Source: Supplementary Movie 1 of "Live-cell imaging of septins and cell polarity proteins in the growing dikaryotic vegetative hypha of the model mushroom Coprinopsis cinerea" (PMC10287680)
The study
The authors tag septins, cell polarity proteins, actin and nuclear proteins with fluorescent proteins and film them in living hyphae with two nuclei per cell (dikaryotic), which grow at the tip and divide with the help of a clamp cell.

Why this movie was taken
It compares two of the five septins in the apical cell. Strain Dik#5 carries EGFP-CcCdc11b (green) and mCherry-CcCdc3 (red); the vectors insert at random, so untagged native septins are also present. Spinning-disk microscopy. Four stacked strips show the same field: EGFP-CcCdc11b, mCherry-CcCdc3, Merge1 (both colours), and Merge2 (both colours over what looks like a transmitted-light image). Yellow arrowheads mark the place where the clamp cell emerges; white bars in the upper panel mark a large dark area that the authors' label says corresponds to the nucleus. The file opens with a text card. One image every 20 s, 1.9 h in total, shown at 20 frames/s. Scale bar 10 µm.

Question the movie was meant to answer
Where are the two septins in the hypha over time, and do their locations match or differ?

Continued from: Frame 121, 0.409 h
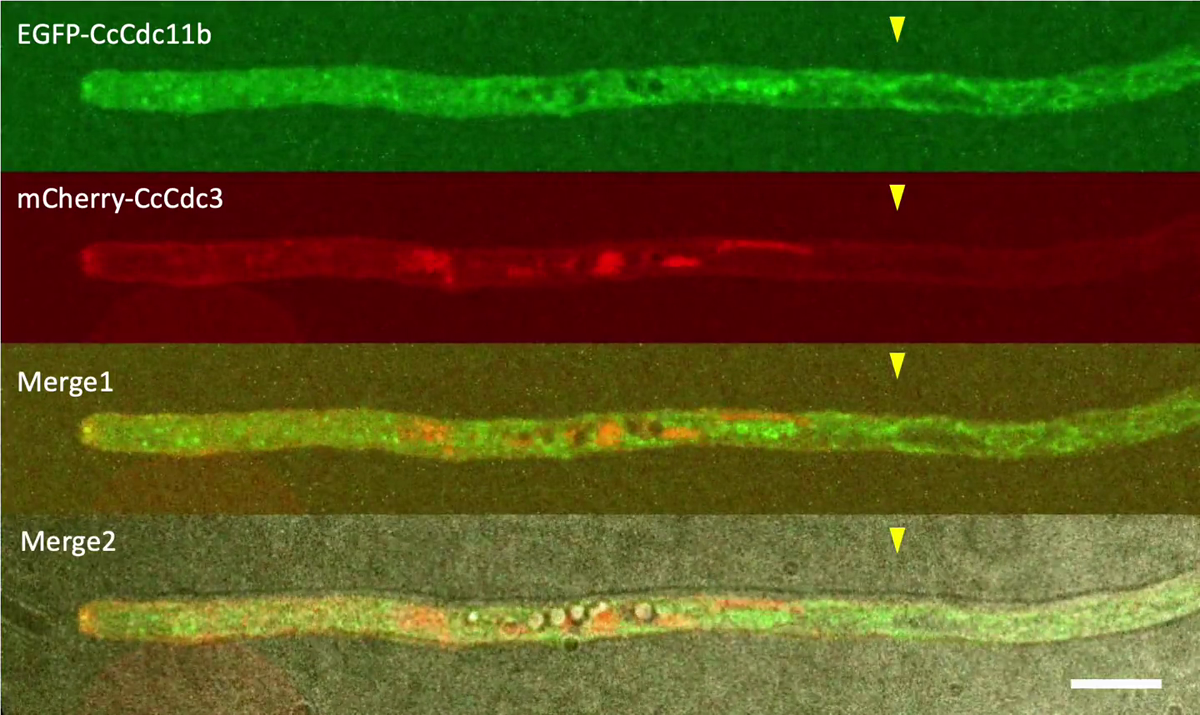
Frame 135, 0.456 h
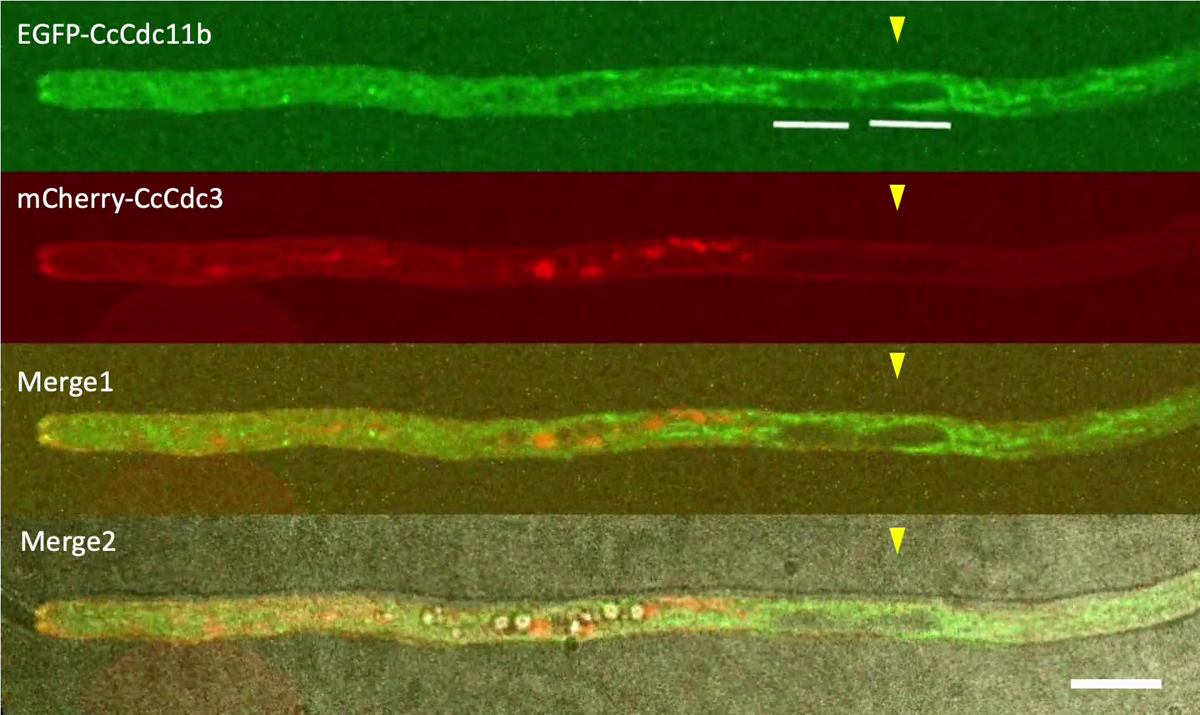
The dikaryon is now moving its nuclei as a closely spaced pair, which brings the second nucleus onto the future clamp site. By the authors' bars, both fronts pause for about a minute, then advance roughly 2.5 µm each while the gap narrows from about 3 to 2 µm. The second nucleus now straddles the site, while the rear of the leading one is about 5 µm beyond it. This renewed advance roughly matches tip growth (about 1.7 µm/min), so the pair is probably being pulled or carried with the apical cytoplasm. Both nuclei still exclude CcCdc11b and show no sign of mitosis.

CcCdc11b briefly forms a transverse row of dots at the leading nucleus's front. It lacks matching CcCdc3 and is gone 20 to 40 s later, so it is probably cytoplasm bordering the nucleus rather than a septin ring.

The mCherry-rich strand persists, breaks into round bodies, then becomes a beaded strand again, strengthening the vacuole-tubule reading. Both septins still share the apex; no collar or clamp bulge is visible.

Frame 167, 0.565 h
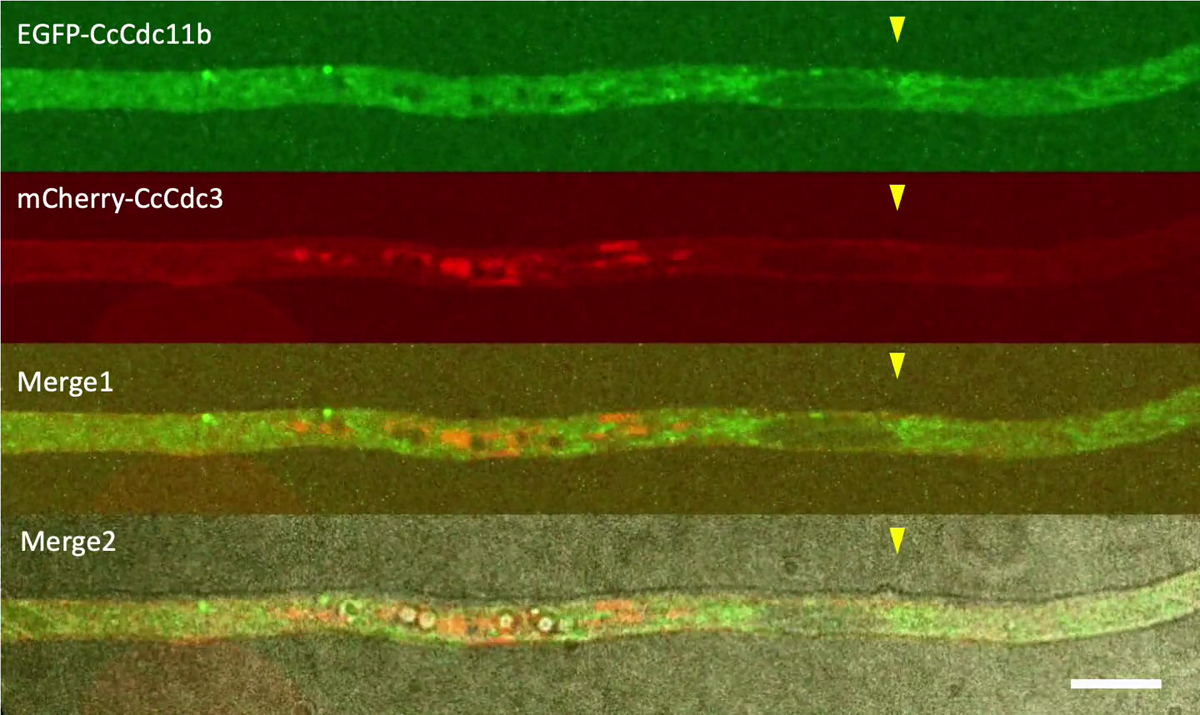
The dikaryon's nuclear pair has probably come into close contact and is being held just ahead of the future clamp site, where the clamp is starting to emerge. The two marked regions become one about 15 to 16 µm long, roughly their earlier combined length. Its front gains only about 2 µm, while its rear moves about 5 to 6 µm tipward to the site, so mainly the second nucleus closes up. Apposition or overlap explains this better than nuclear fusion, which is not expected in vegetative hyphae, although no nuclear marker can confirm it.

Meanwhile the refractile granules drift tipward by about 10 µm, so my suggestion that the apical cytoplasm carries the nuclei is weakened; anchoring or balanced motor forces fit better.

CcCdc11b-rich cytoplasm sharply bounds the pair at both ends, without a matching CcCdc3 collar. In the last 2 to 3 min the wall at the marked site bows outward by somewhat over half a micrometre, the first sign of the clamp, which therefore follows the arrival of the nuclei. The apex has grown out of view, so its septins can no longer be followed.

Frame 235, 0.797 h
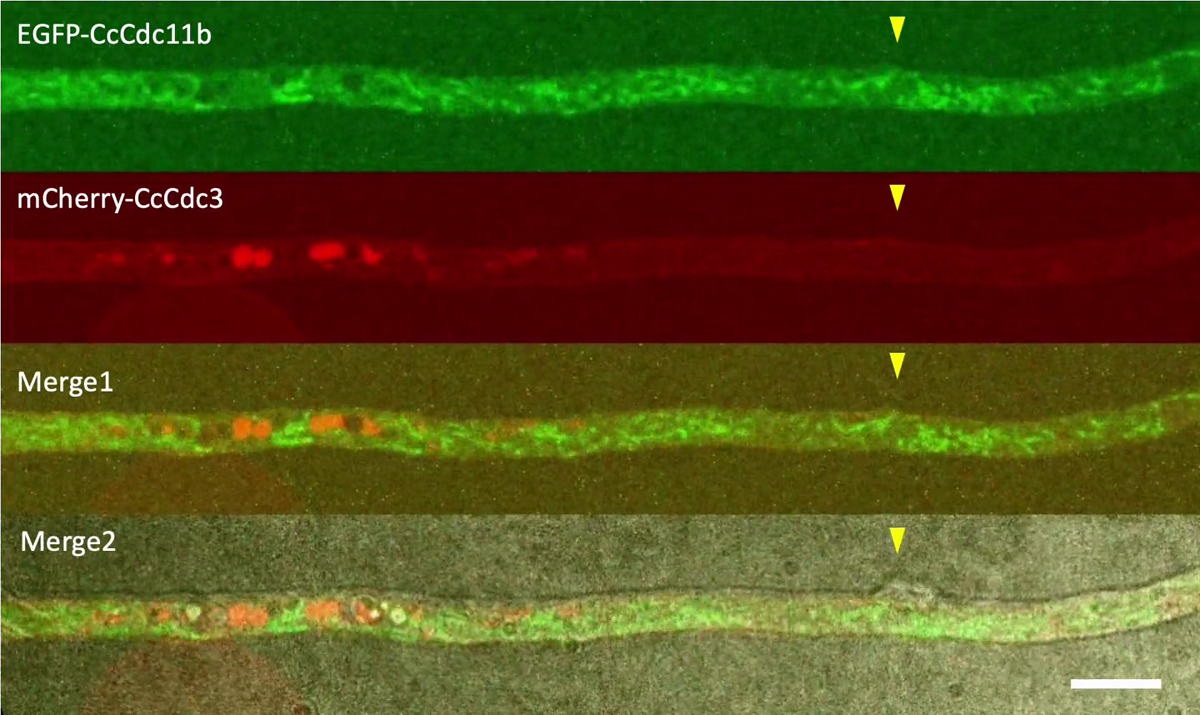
The dikaryon is growing its clamp cell. The small bump at the marked site becomes a low bulge about 7 µm long and 2 µm high within 10 to 12 min, then stops enlarging. It leans toward the subapical side, the direction a clamp must grow to fuse. As it rises, CcCdc3 brightens by more than half along the clamp-side cortex, bowing out over the bulge's base, while the opposite cortex hardly changes; by the end this lining is fading. Clamp outgrowth therefore recruits CcCdc3, as at the apex, and CcCdc11b also brightens on that side, though streaky cytoplasm contributes.

The nuclear pair stays beside the site as one CcCdc11b-excluding region for about 12 min, shortening from about 14 to 11 µm. In the last 2 to 3 min its borders dissolve and CcCdc11b fills it smoothly. Entry into mitosis is likely: in the same study's film of tagged histone and SUMO2, SUMO2 leaves the paired nuclei as they condense, so nuclear contents and cytoplasm probably mix. Movement or focus remains possible.

CcCdc11b also shifts from diffuse and punctate to long streaks along the hypha, even where there are few mCherry-rich bodies or granules. CcCdc3 shows no matching streaks. My squeezed-cytoplasm reading is now too simple: they could be CcCdc11b filaments or CcCdc11b on other structures. The mCherry-rich bodies, meanwhile, round up and drift roughly 15 µm tipward with the granules.

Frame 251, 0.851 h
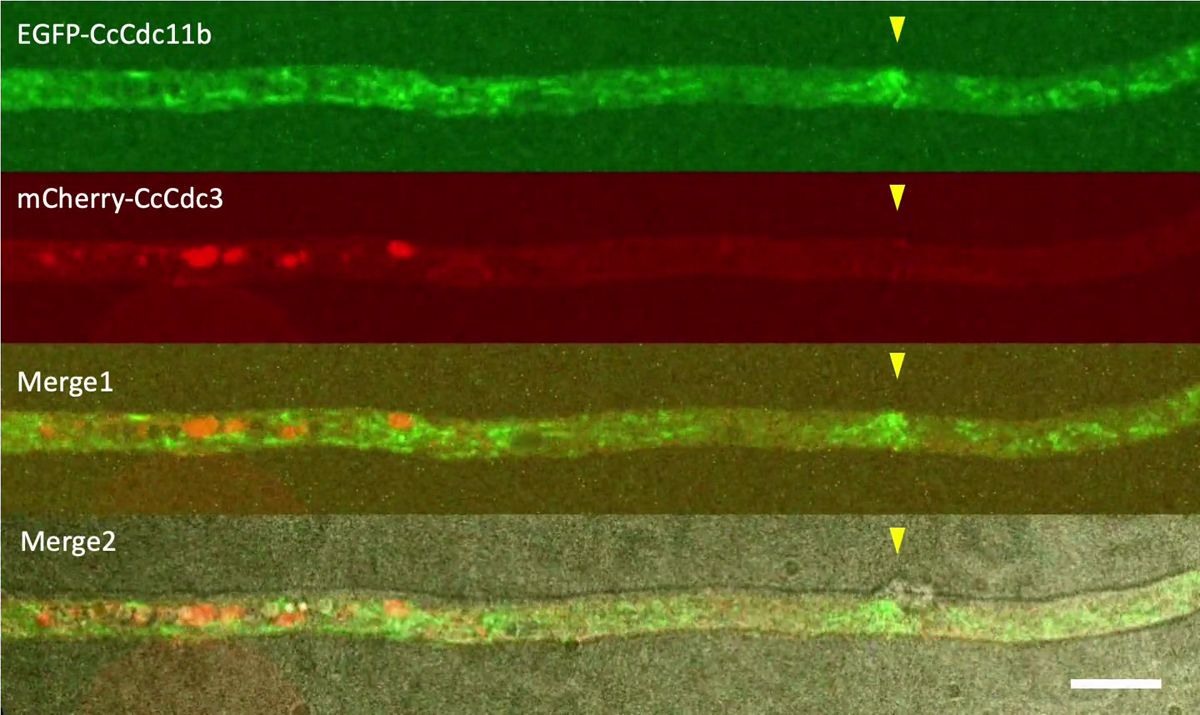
The dikaryon is now assembling a septin ring for septation in the main hypha at the base of its clamp, with both septins arriving together. Within about a minute a CcCdc11b band brightens across the whole hypha, and CcCdc3 appears as two spots about 4 µm apart at opposite cortices in the same plane, as an optical section through a ring would show. The band persists and thickens on the clamp side into a core about 4 µm wide, with streaks fanning in from the tipward side. The neighbouring cytoplasm dims, so CcCdc11b is probably being redistributed locally. CcCdc3 meanwhile loses its earlier lining of the clamp-side cortex, so it may be moving from the clamp's base into the ring.

The clamp bulge no longer grows. The smooth, border-free zone ahead of the site persists for several minutes, and then a small CcCdc11b-excluding region only about 3 µm long is marked about 16 to 19 µm tipward. A nucleus this small suggests that mitosis has just been completed, although no nuclear marker shows it.

mCherry-rich bodies move roughly 4 to 9 µm tipward at differing speeds while splitting and regrouping, which fits vacuole transport.

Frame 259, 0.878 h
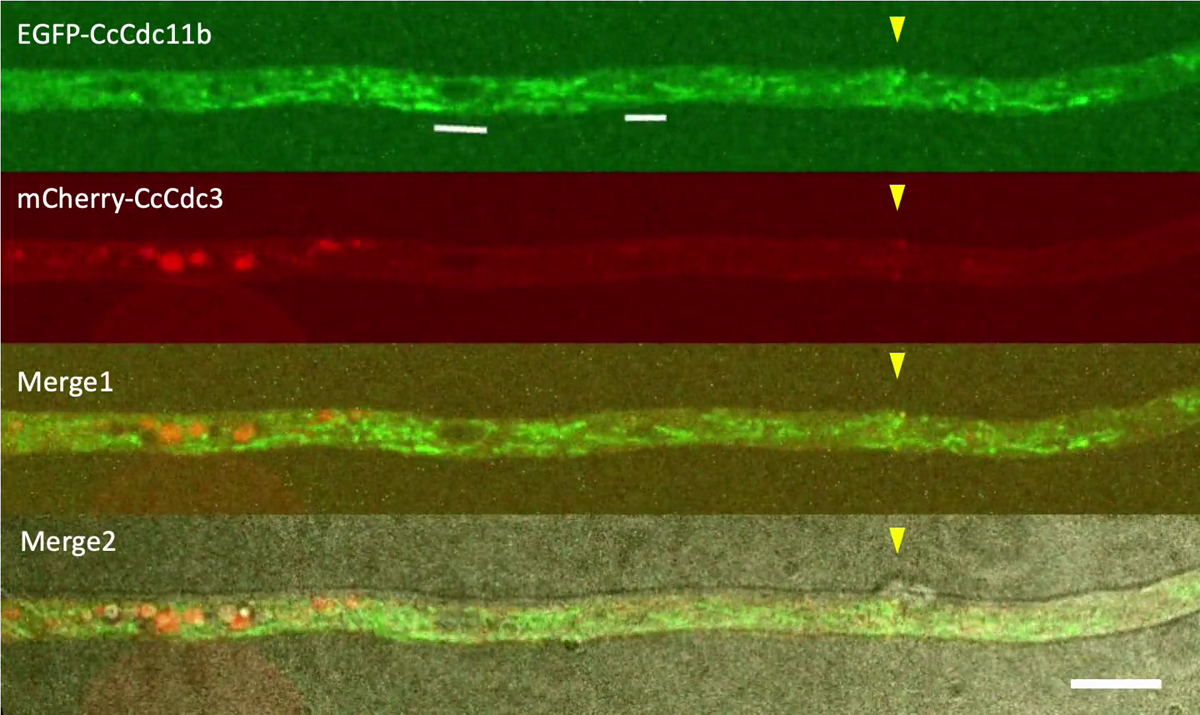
The dikaryon has probably already divided its nuclei, and two daughters are now heading tipward in the apical cell. Two CcCdc11b-excluding regions are marked about 28 and 48 µm ahead of the clamp site, each only about 4 to 6 µm long against roughly 10 µm for each nucleus of the earlier pair. They advance about 3 to 4 µm in the last 40 s, probably pulled by microtubule motors. Conjugate division would leave the other two daughters in the clamp and subapical side, but neither is distinct; migration of undivided nuclei is less likely.

At the division site the septin ring is stable. CcCdc3 keeps its two cortical spots about 4 µm apart, on opposite sides of the hypha, so the ring still spans its full width and has not begun to close. The broad CcCdc11b patch fades and narrows toward a thin transverse band in the same plane, so the two septins share this site, with streaks elsewhere remaining mainly CcCdc11b. No septum is resolved, and the clamp bulge does not change.

One mCherry-rich body stretches into a strand and fragments, as a vacuole would.

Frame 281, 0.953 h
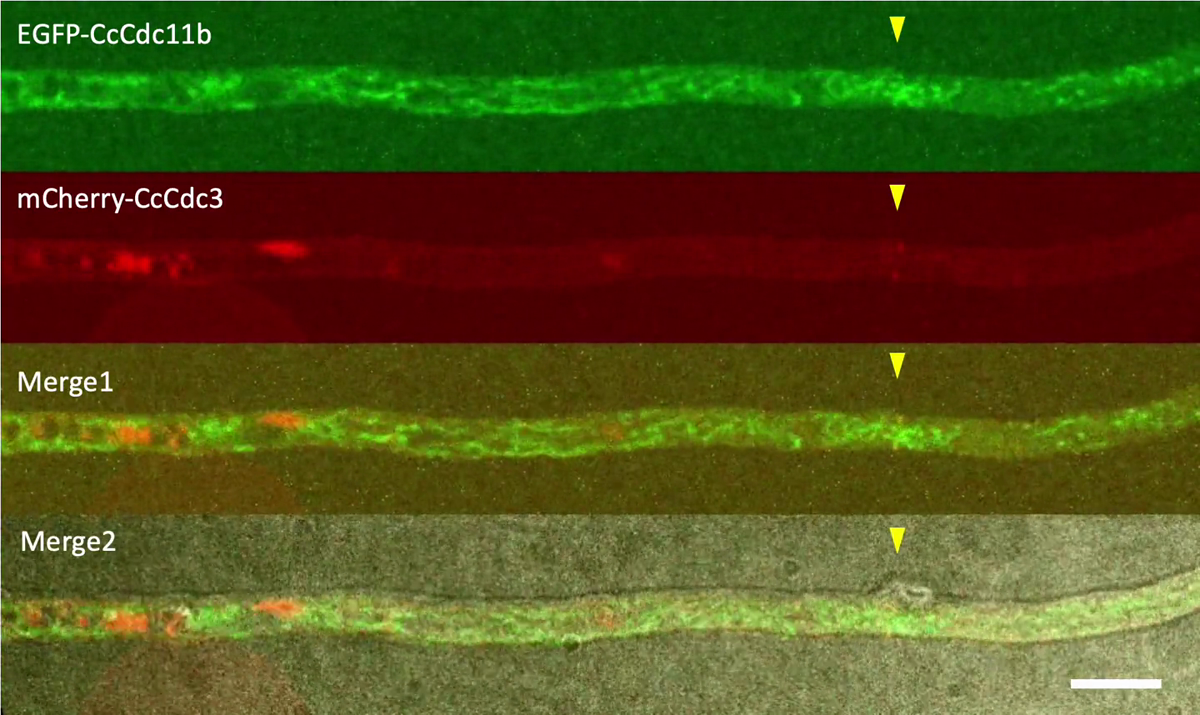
The dikaryon's septin ring is starting to close in the main hypha beside the clamp. The two CcCdc3 spots become sharper and, over the last 2 min or so, the clamp-side one begins to move inward, so the ring's width falls from about 3.8 to 3.1 µm while the clamp's outline stays equally sharp. This is how a ring riding on an ingrowing septum should look. CcCdc11b forms a transverse band there midway through the interval, then brightens into a core flanked by streaks, mostly on the tipward side. Both septins therefore share the division site, while the streaks remain mainly CcCdc11b. No cross-wall is visible, and the clamp bulge does not grow.

Just subapical to the site, CcCdc11b streaks give way to smoother, dimmer signal over about 9 µm. Septin may have been released or redistributed; a daughter nucleus nearby is possible but unproven. The two apical nuclei are no longer distinct by the end, so mitosis still rests on inference.

The mCherry-rich strand fragments regroup into one compact body, move about 6 µm tipward and stretch again, as vacuoles would.

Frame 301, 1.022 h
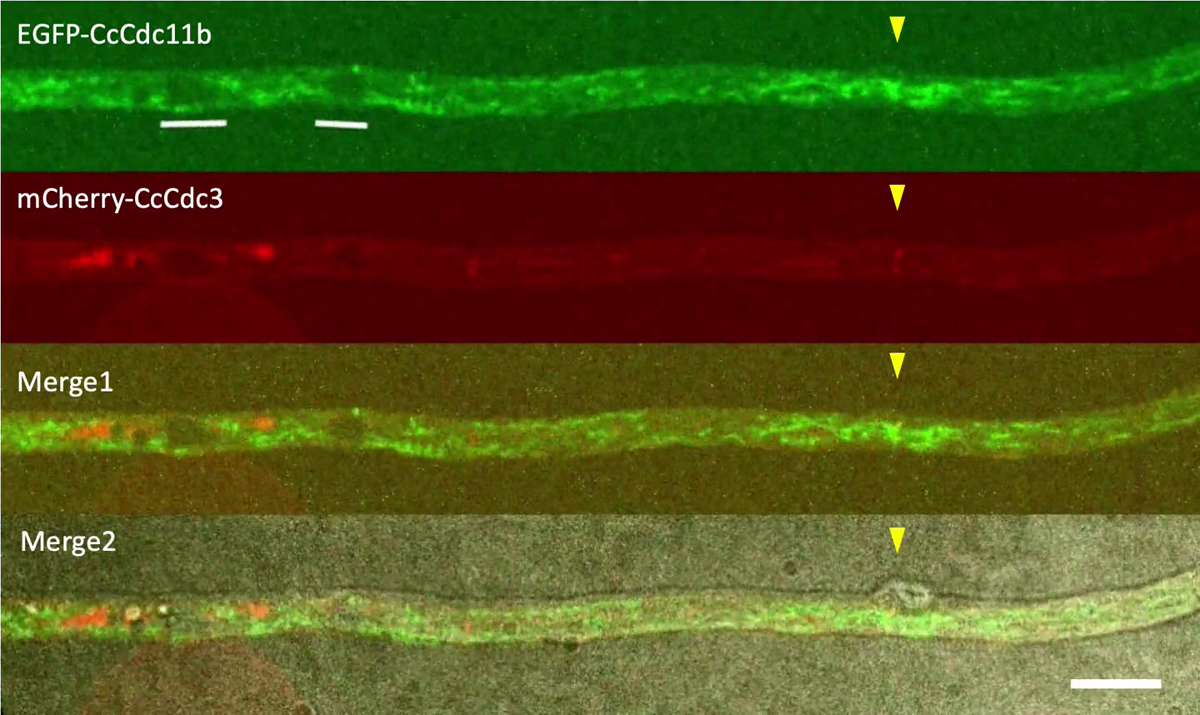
The dikaryon's septin ring is constricting at the division site while the two apical nuclei travel tipward. The paired CcCdc3 spots converge from both sides, from about 3.1 to 1.8 µm apart in 4 min, and brighten as they do, approaching a short transverse line. A septum growing inward with the ring at its edge explains this best, although no cross-wall is visible. The CcCdc11b core stays broader but also draws in from the hypha's sides. CcCdc11b streaks refill the dim region just subapical, so that clearing was temporary; reassembly or departure of a nucleus could explain it. The clamp bulge does not change.

Both apical nuclei are marked again, so their loss in my last note was temporary. They lie about 62 and 78 µm ahead of the clamp site, having covered roughly 4 to 5 µm/min until 0.964 h and about 2 µm/min since, close to the earlier rate of tip growth, so they are probably slowing to keep station with the tip. Their spacing stays at 16 to 17 µm, suggesting coordinated motor pulling. The leading one also forms a hole in mCherry, with a thin mCherry strand along its flank, so it excludes both signals, as a nucleus should. It outpaces the mCherry-rich bodies, which again argues against bulk flow alone.

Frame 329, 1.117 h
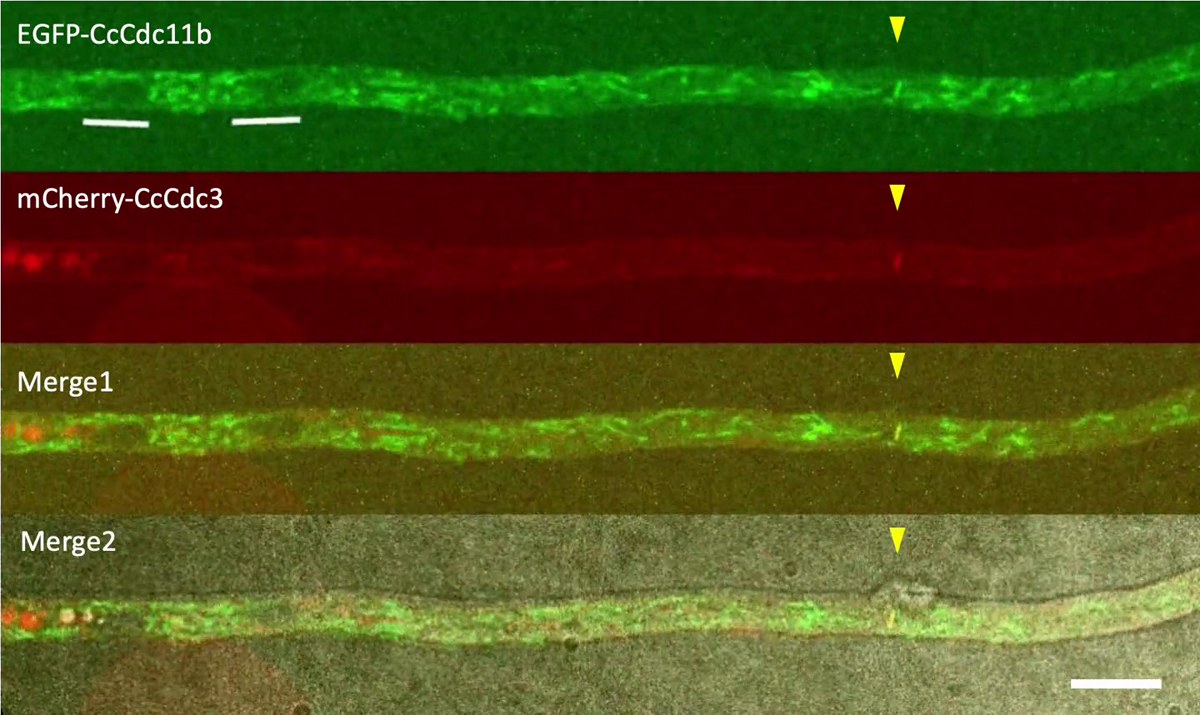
The dikaryon's septation ring finishes constricting in the main hypha, and both septins share it. CcCdc3's two spots move together from about 1.8 µm apart until they merge into one short bar, about 10 to 12 min after they began to converge. The approach from both sides is steady, so closure explains it better than a changed optical section. The broad CcCdc11b core disperses and, by the last minute or so, a thin transverse bar about 2 µm long stands out, coinciding with CcCdc3. An inward-growing septum would carry the ring this way, though no cross-wall is visible. CcCdc11b streaks remain on both sides but thin out next to the bar, especially tipward, so CcCdc11b may be recruited into the ring or cleared from around it. The streaks still lack matching CcCdc3. The clamp bulge does not enlarge.

The apical nuclei advance about 8 to 9 µm each (roughly 1.5 µm/min), reaching about 71 and 88 µm ahead of the clamp. This supports the slowdown toward tip-growth speed, and their restored 16 to 17 µm spacing suggests coordinated positioning. mCherry-rich bodies collect ahead of the leading nucleus, while those between and behind the nuclei disappear.

